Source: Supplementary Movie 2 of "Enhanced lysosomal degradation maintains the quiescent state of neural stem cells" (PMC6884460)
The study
The authors culture mouse neural stem cells (NSCs) and ask how lysosomal activity relates to whether the cells proliferate or are quiescent. One tool is TFEB, a transcription factor that is a master regulator of lysosome formation and is inactivated by phosphorylation.

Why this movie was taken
It follows live NSCs carrying a lentiviral, doxycycline-inducible TFEB S210A mutant fused to GFP. S210A removes a phosphorylation site and is used as a constitutively active form; Supplementary Movie 1 is the wild-type TFEB-GFP counterpart. Merged view: bright field in grey, TFEB-GFP in green. Single panel; the dark cross through the middle looks like seams between tiled fields. Images every 10 min for 24 h, starting 1 day after seeding in doxycycline medium, played at 10 frames per second. Red arrows and red numbers, where present, were added by the authors to give positions of dividing cells and frame numbers. No scale bar is seen in the frames supplied.

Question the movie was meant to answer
How do cells expressing this TFEB form behave over a day, and do they divide, and how often?

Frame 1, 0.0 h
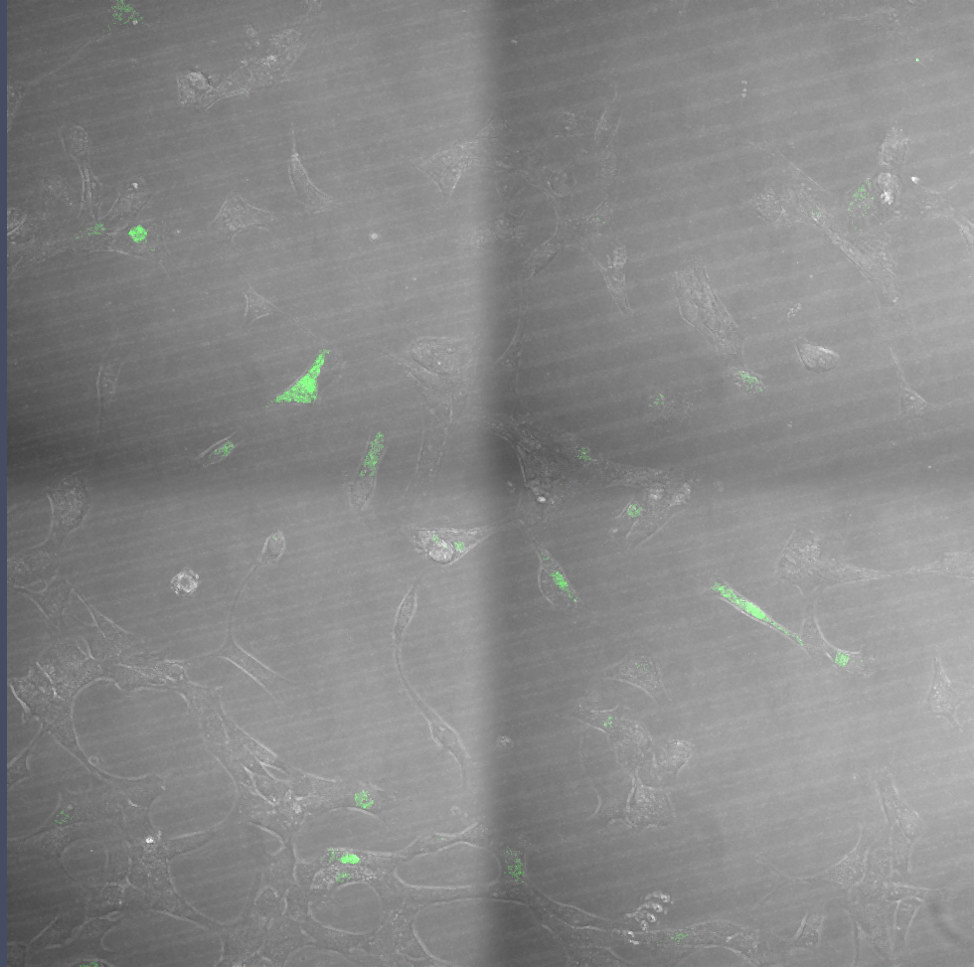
These are adherent mouse neural stem cells, which can either cycle or rest in quiescence, and the experiment asks whether driving the lysosomal programme shifts that choice. In well-fed cells, kinases at the lysosome surface, chiefly mTORC1, phosphorylate TFEB, and 14-3-3 proteins then hold it in the cytoplasm. When phosphorylation falls, TFEB enters the nucleus and switches on genes for lysosomal enzymes, the acidifying proton pump and autophagy. S210A removes a site needed for that retention, so TFEB should stay active even when nutrients are plentiful.

After a day in doxycycline, only a minority of cells, roughly twenty, show detectable TFEB-GFP, and their levels differ widely, probably reflecting uneven viral delivery and induction. In several cells the signal is a compact patch within the cell body, consistent with nuclear TFEB, though no nuclear marker confirms this. In the brightest triangular and spindle-shaped cells it also fills the cytoplasm, perhaps because strong overexpression exceeds nuclear import.

Most cells are attached and spread, many bipolar with long processes, and they form a connected network in the denser lower-left region. Few are rounded, and one frame cannot distinguish mitotic rounding from death or poor attachment. GFP-negative neighbours offer an imperfect internal comparison, since they may express TFEB below detection.

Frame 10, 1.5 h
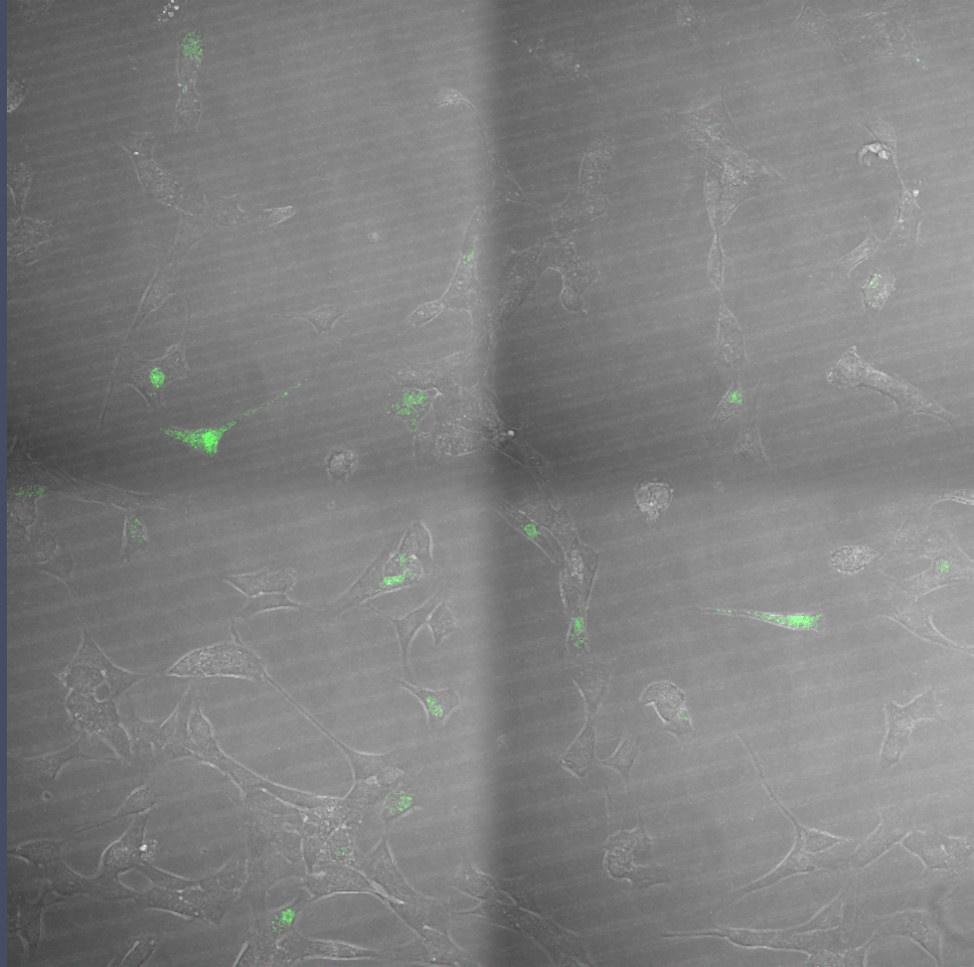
The NSCs are highly motile, and high TFEB S210A-GFP has not stopped them crawling. The brightest triangular cell stretches into a spindle by about 0.5 h, then moves its body away from its old position, trailing a long thin process and re-spreading into a broad, angular front by 1.0 h. This probably reflects actin-driven protrusion, with myosin pulling the body forward while the rear adhesion releases slowly. The bright spindle cell first shortens, then elongates again with its body at one end and a tail behind. Unlabelled neighbours also relocate, and the loops of the dense network rearrange.

The strongest compact TFEB-GFP patch travels within its cell without dispersing, which fits steady nuclear localisation.

Several GFP-negative cells are now rounded. One, near the triangular cell, has stayed round since about 0.5 h without visibly splitting, so mitosis, detachment and stress all remain possible. No clear division of a GFP-positive cell is visible, but 1.5 h is far too short to infer quiescence.

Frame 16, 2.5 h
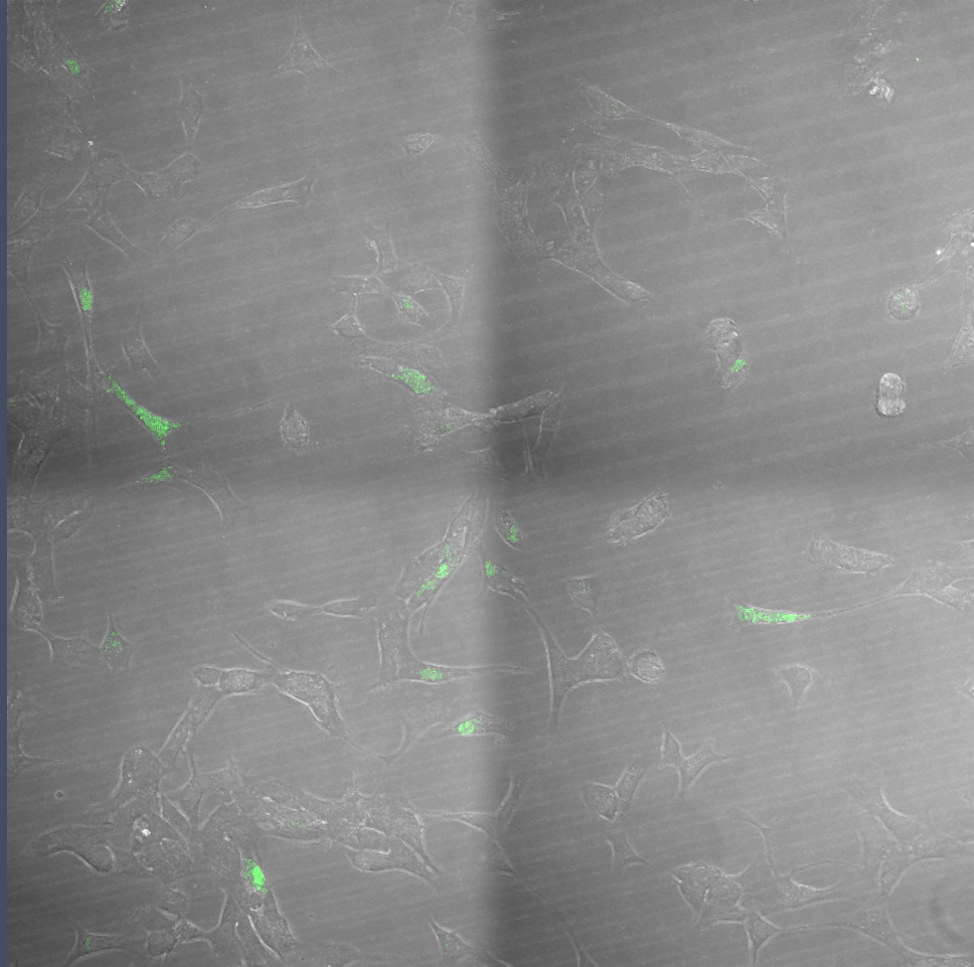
The NSCs keep changing shape, but no cell yet completes a clear division. The best GFP-negative candidate, elongated until 2.0 h, becomes a round body pressed against a second angular one by 2.2 h and a single block of two equal lobes by 2.5 h. This could be an actomyosin ring pinching one cell, but a smooth single sphere never precedes the lobes, so two neighbours in contact fit as well; separate, re-spreading daughters would be needed. No TFEB S210A-GFP cell clearly divides, but a weakly positive cell nearby is now smoothly round and could be entering mitosis.

Rounding alone is a poor mitotic marker here: the GFP-negative cell near the bright triangular one narrows without splitting, and another round cell re-spreads as one elongated cell, making death unlikely for them.

Strong expressers stay motile and repolarise. The triangular cell shortens, loses its thin, beaded tail and extends a new process the opposite way, while the bright spindle cell exchanges broad and tapered ends. One cell's several TFEB-GFP clumps rearrange, which fits cytoplasmic aggregates or lysosome-associated protein, or overlapping cells, better than one nucleus.

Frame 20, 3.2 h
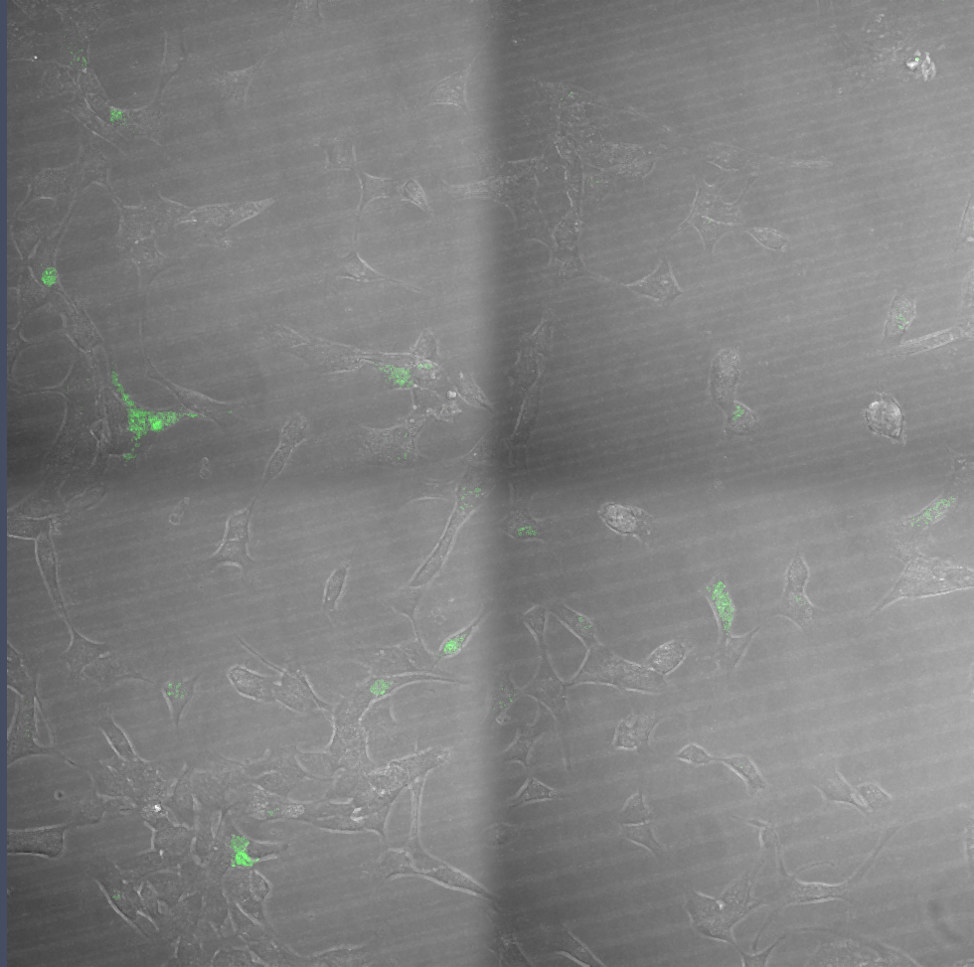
Active crawling brings two TFEB S210A-GFP cells into contact, so high expression still allows them to reposition. A smaller positive cell moves up to the bright triangular one, touches it at 3.0 h and overlaps it by 3.2 h. Their signals now look like one, but fusion cannot be inferred. The bright spindle cell withdraws its long tail, broadens, then re-elongates about 90° from its old axis, as expected when a new actin-rich front replaces the old one.

The GFP-negative division candidate does not resolve into daughters: its two lobes become one compact mass by 2.7 h and stay so to 3.2 h, whereas daughters would flatten apart. Contact between two cells, or simple contraction, is more likely than cytokinesis. The weakly positive round cell re-spreads, apparently undivided, as does the long-rounded cell near the triangular one.

The strongest TFEB-GFP patch becomes irregular and extends toward a process, weakening the case for exclusively nuclear signal, though contraction or cell overlap could contribute. No positive cell clearly divides.

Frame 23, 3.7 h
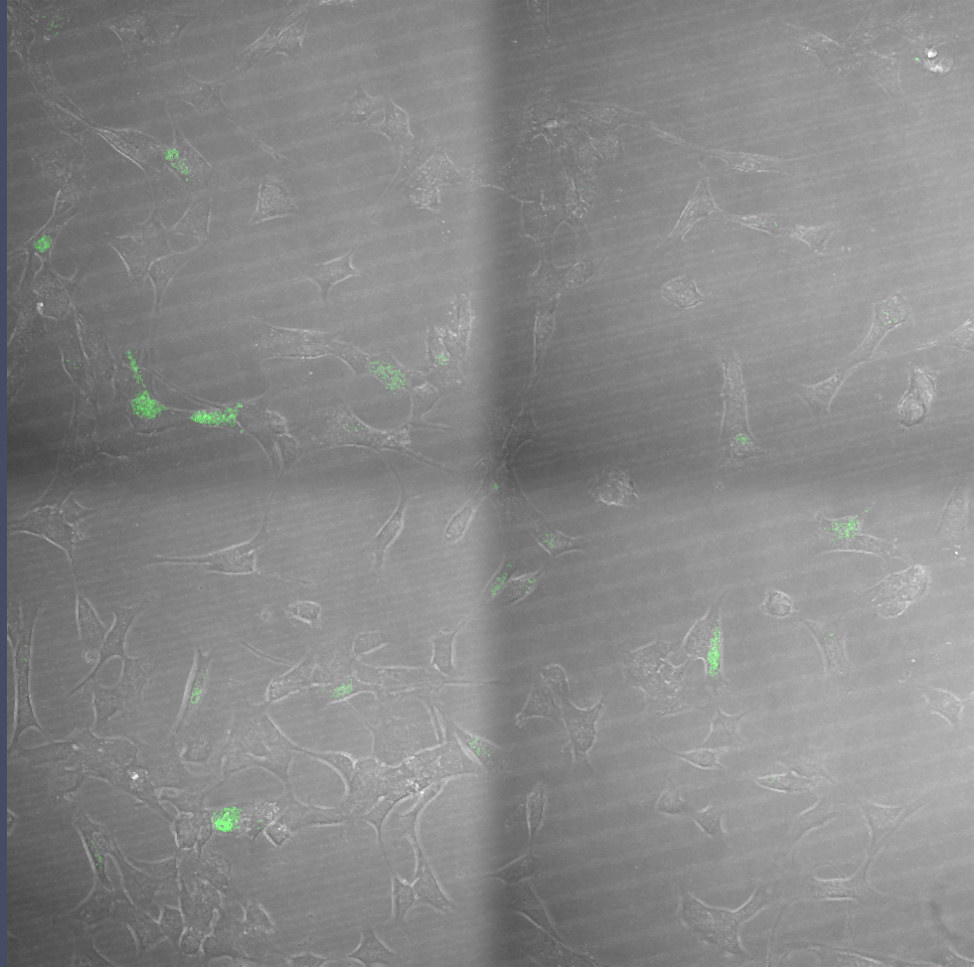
Contact between the two brightest TFEB S210A-GFP cells is temporary, which argues against fusion. The smaller cell extends away from the triangular one at 3.4 h, is joined to it by only a thin strand at 3.5 h, and is clearly apart by 3.7 h. Their parting resembles cytokinesis, but two cells were seen to meet earlier and neither rounded up, so this is separation after contact, probably by protrusion and release of weak adhesions.

The bright spindle cell elongates by 3.4 h and shortens again by 3.7 h, showing that strong expression leaves its shape cycle intact. The strongest TFEB-GFP patch regains a compact, rounded outline, so its earlier irregularity was probably transient deformation or overlap, and nuclear enrichment remains plausible.

Another positive cell becomes compact at 3.4 h, then stretches and lies beside a weakly positive cell. A neighbour was already nearby, so this is more likely contact than division, and the tile seam makes their signal hard to compare. No positive cell clearly divides.

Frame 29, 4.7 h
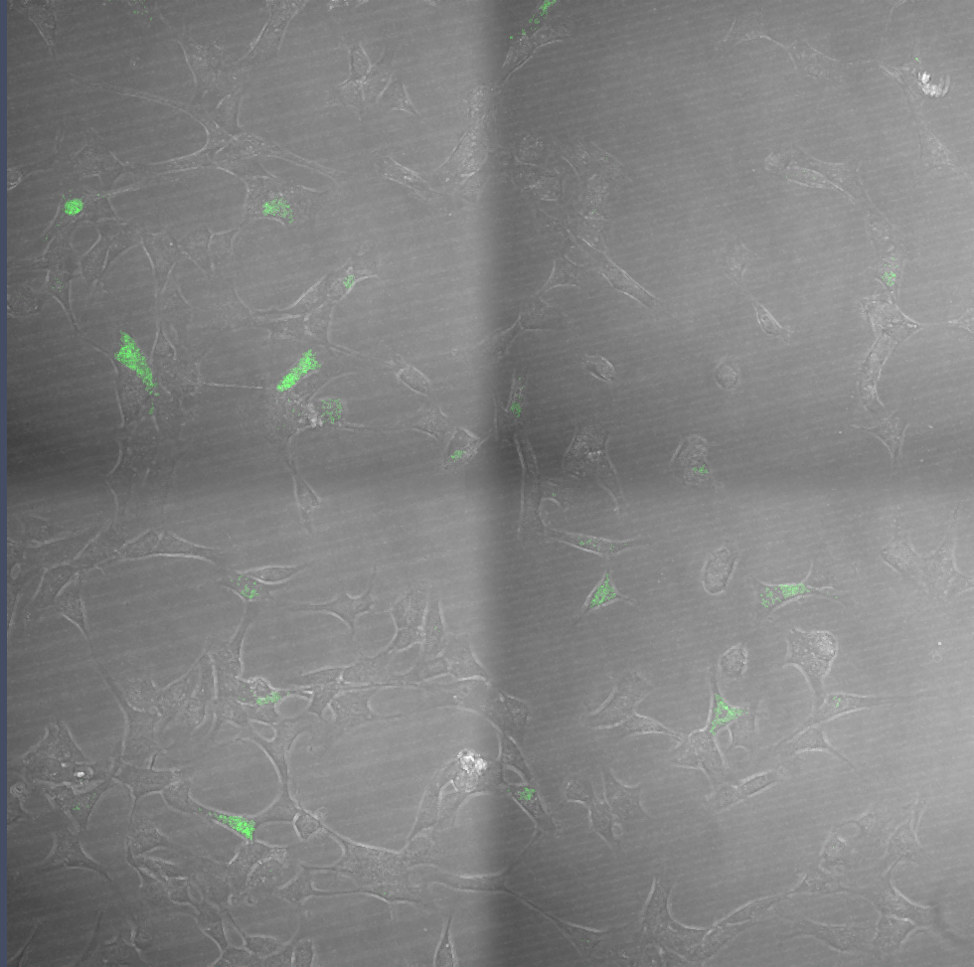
The TFEB S210A-GFP cells keep migrating, and the bright triangular cell now shows how: it sends out a process first, then moves its body into it. Its signal is split between a body and a slender process until about 4.0 h. The process then thickens, and by 4.7 h the bulk lies at its far end with a tapering tail behind. This probably reflects actomyosin pushing or pulling cell contents forward. Its former contact partner reshapes into a wedge, then re-elongates facing away, so their separation persists.

The strongest TFEB-GFP patch stretches and fills the tapered body of its cell, again weakening exclusively nuclear localisation. Conversely, another positive cell gathers its signal into a smooth, compact patch as it travels, fitting nuclear enrichment or simple contraction. The bright spindle cell becomes broader and dimmer, perhaps because it spreads thinner.

Two weakly positive neighbours separate, but both were present beforehand. No positive cell clearly divides; a GFP-negative refractile mass could be rounding, dying or debris.

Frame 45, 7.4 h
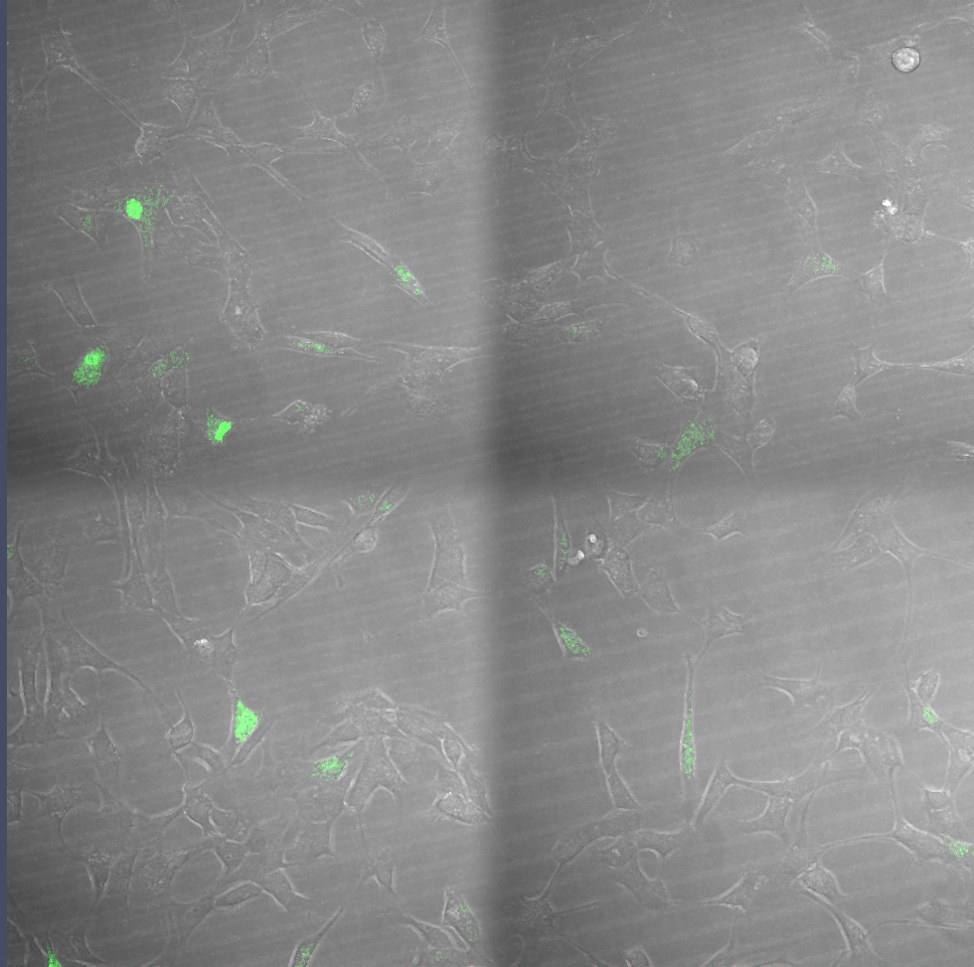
TFEB S210A-GFP is now concentrating inside several of the strong expressers, the best evidence so far for nuclear accumulation. The cell with the smooth compact patch keeps it as it travels, and from about 6.0 h the patch stands out against a fainter, granular cytoplasm; that cell's total signal roughly doubles over these hours, so protein is probably still being made. The two bright former contact partners, filled fairly evenly at 5.2–5.5 h, each develop a smaller, much brighter body beside dimmer signal, one by 6.0 h and the other by 6.5 h. Import may be outpacing export, but cell contraction or protein clumping could look similar. The bright cell in the dense lower-left network broadens and stays evenly filled, so the cells are not in step.

Two weakly positive cells on the sparser side meet by about 5.2 h, then move apart, one stretching into a very long spindle; both existed beforehand, so this is not division.

GFP-negative NSCs now clearly divide. One, spherical at 6.5 h beside a positive cell of the dense network, is two lobes at 6.7 h. Another, spherical at 6.7 h, splits into equal round daughters at 6.9 h that lose this form by 7.2 h. A third is a smooth sphere at 7.4 h. No positive cell clearly divides.

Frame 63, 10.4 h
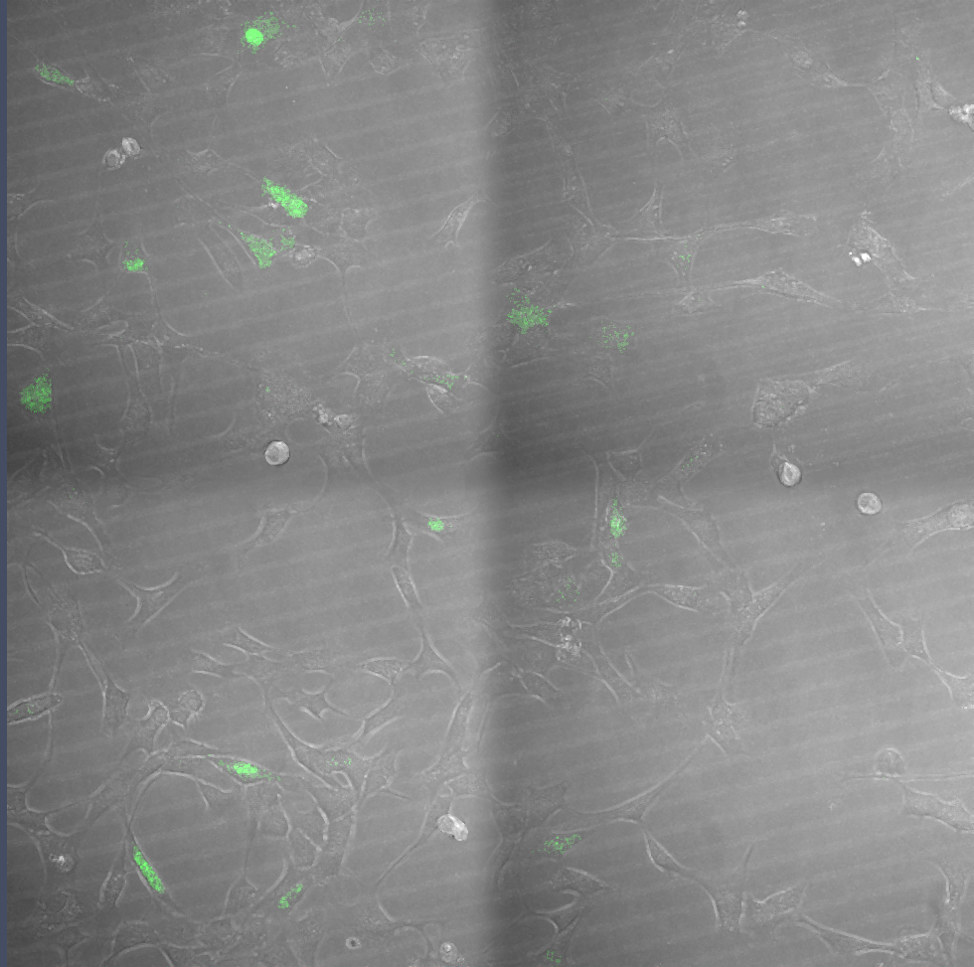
TFEB S210A-GFP concentration proves reversible in two strong expressers. One former contact partner holds a bright compact patch through 8.4 h, but by 8.9 h its signal fills a broader body and stays fairly even to 10.4 h. The other switches between patchy and filled, ending broad and dimmer. Nuclear export, new cytoplasmic protein, or simply re-spreading could explain this. Export is plausible because, in other cells, the human S211A mutant, presumably the counterpart of S210A, can still leave the nucleus (PMC6098152, PMC6041281). The cell with the smooth compact patch differs: its patch persists beside dimmer, granular cytoplasm over a long migration, fitting stable nuclear enrichment or an aggregate.

GFP-negative cells keep dividing. One sphere becomes two round lobes at 9.1 h and another, spherical at 10.2 h, does so at 10.4 h; several other negative cells are newly round, as if entering mitosis.

No positive cell clearly divides. A strong and a weak expresser touch around 7.9–8.4 h, part, and lie close again by 10.4 h, so this is contact. Another bright cell crawls out of the field, limiting any count.

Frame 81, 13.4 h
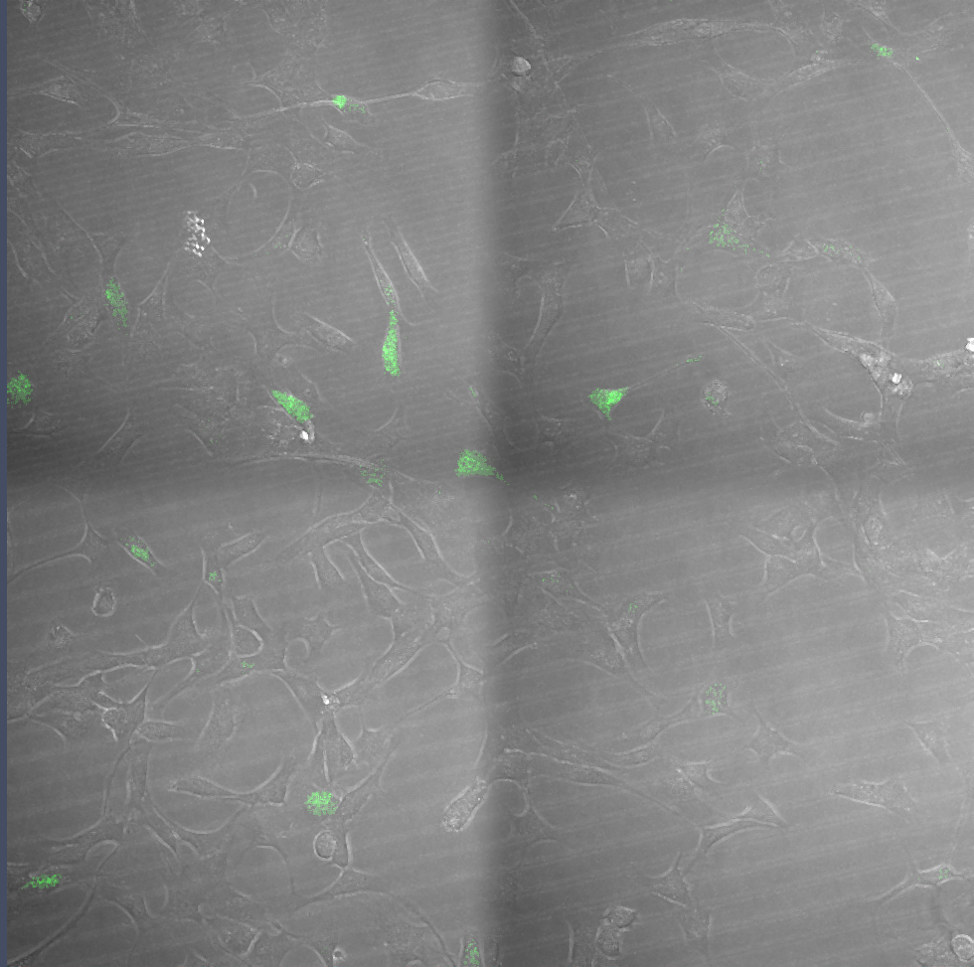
The GFP-negative NSCs divide repeatedly in this interval, while no TFEB S210A-GFP cell clearly does. At least ten negative spheres each become two touching lobes, the first at 10.6 h and a cluster between 12.2 and 13.2 h. Most lose their rounded form within an image or two, so daughters re-attach in about 10–30 min.

One positive cell briefly resembles a mitotic entrant: its TFEB-GFP becomes small and intense, then round at 12.4 h. This patch sits inside a longer cell whose tapering cytoplasm still carries dimmer signal, so the cell itself has not rounded. By 12.9–13.4 h the signal has spread through a single wedge-shaped cell trailing a thin process. Nuclear enrichment followed by release to the cytoplasm fits this best, though clumping is possible.

The smaller, brighter former contact partner meets again the dimmer expresser it touched around 8 h; they overlap around 11.4–12.4 h and then part, one drawing out into a spindle. The other former partner stays apart near the field's edge. Another expresser, broad at 10.4 h, elongates by 11.4 h, crawls with a long tail, then re-spreads. These reversible shape cycles show motility without division.

The cell with the persistent compact patch leaves the field after 10.9 h, so its fate is unknown.

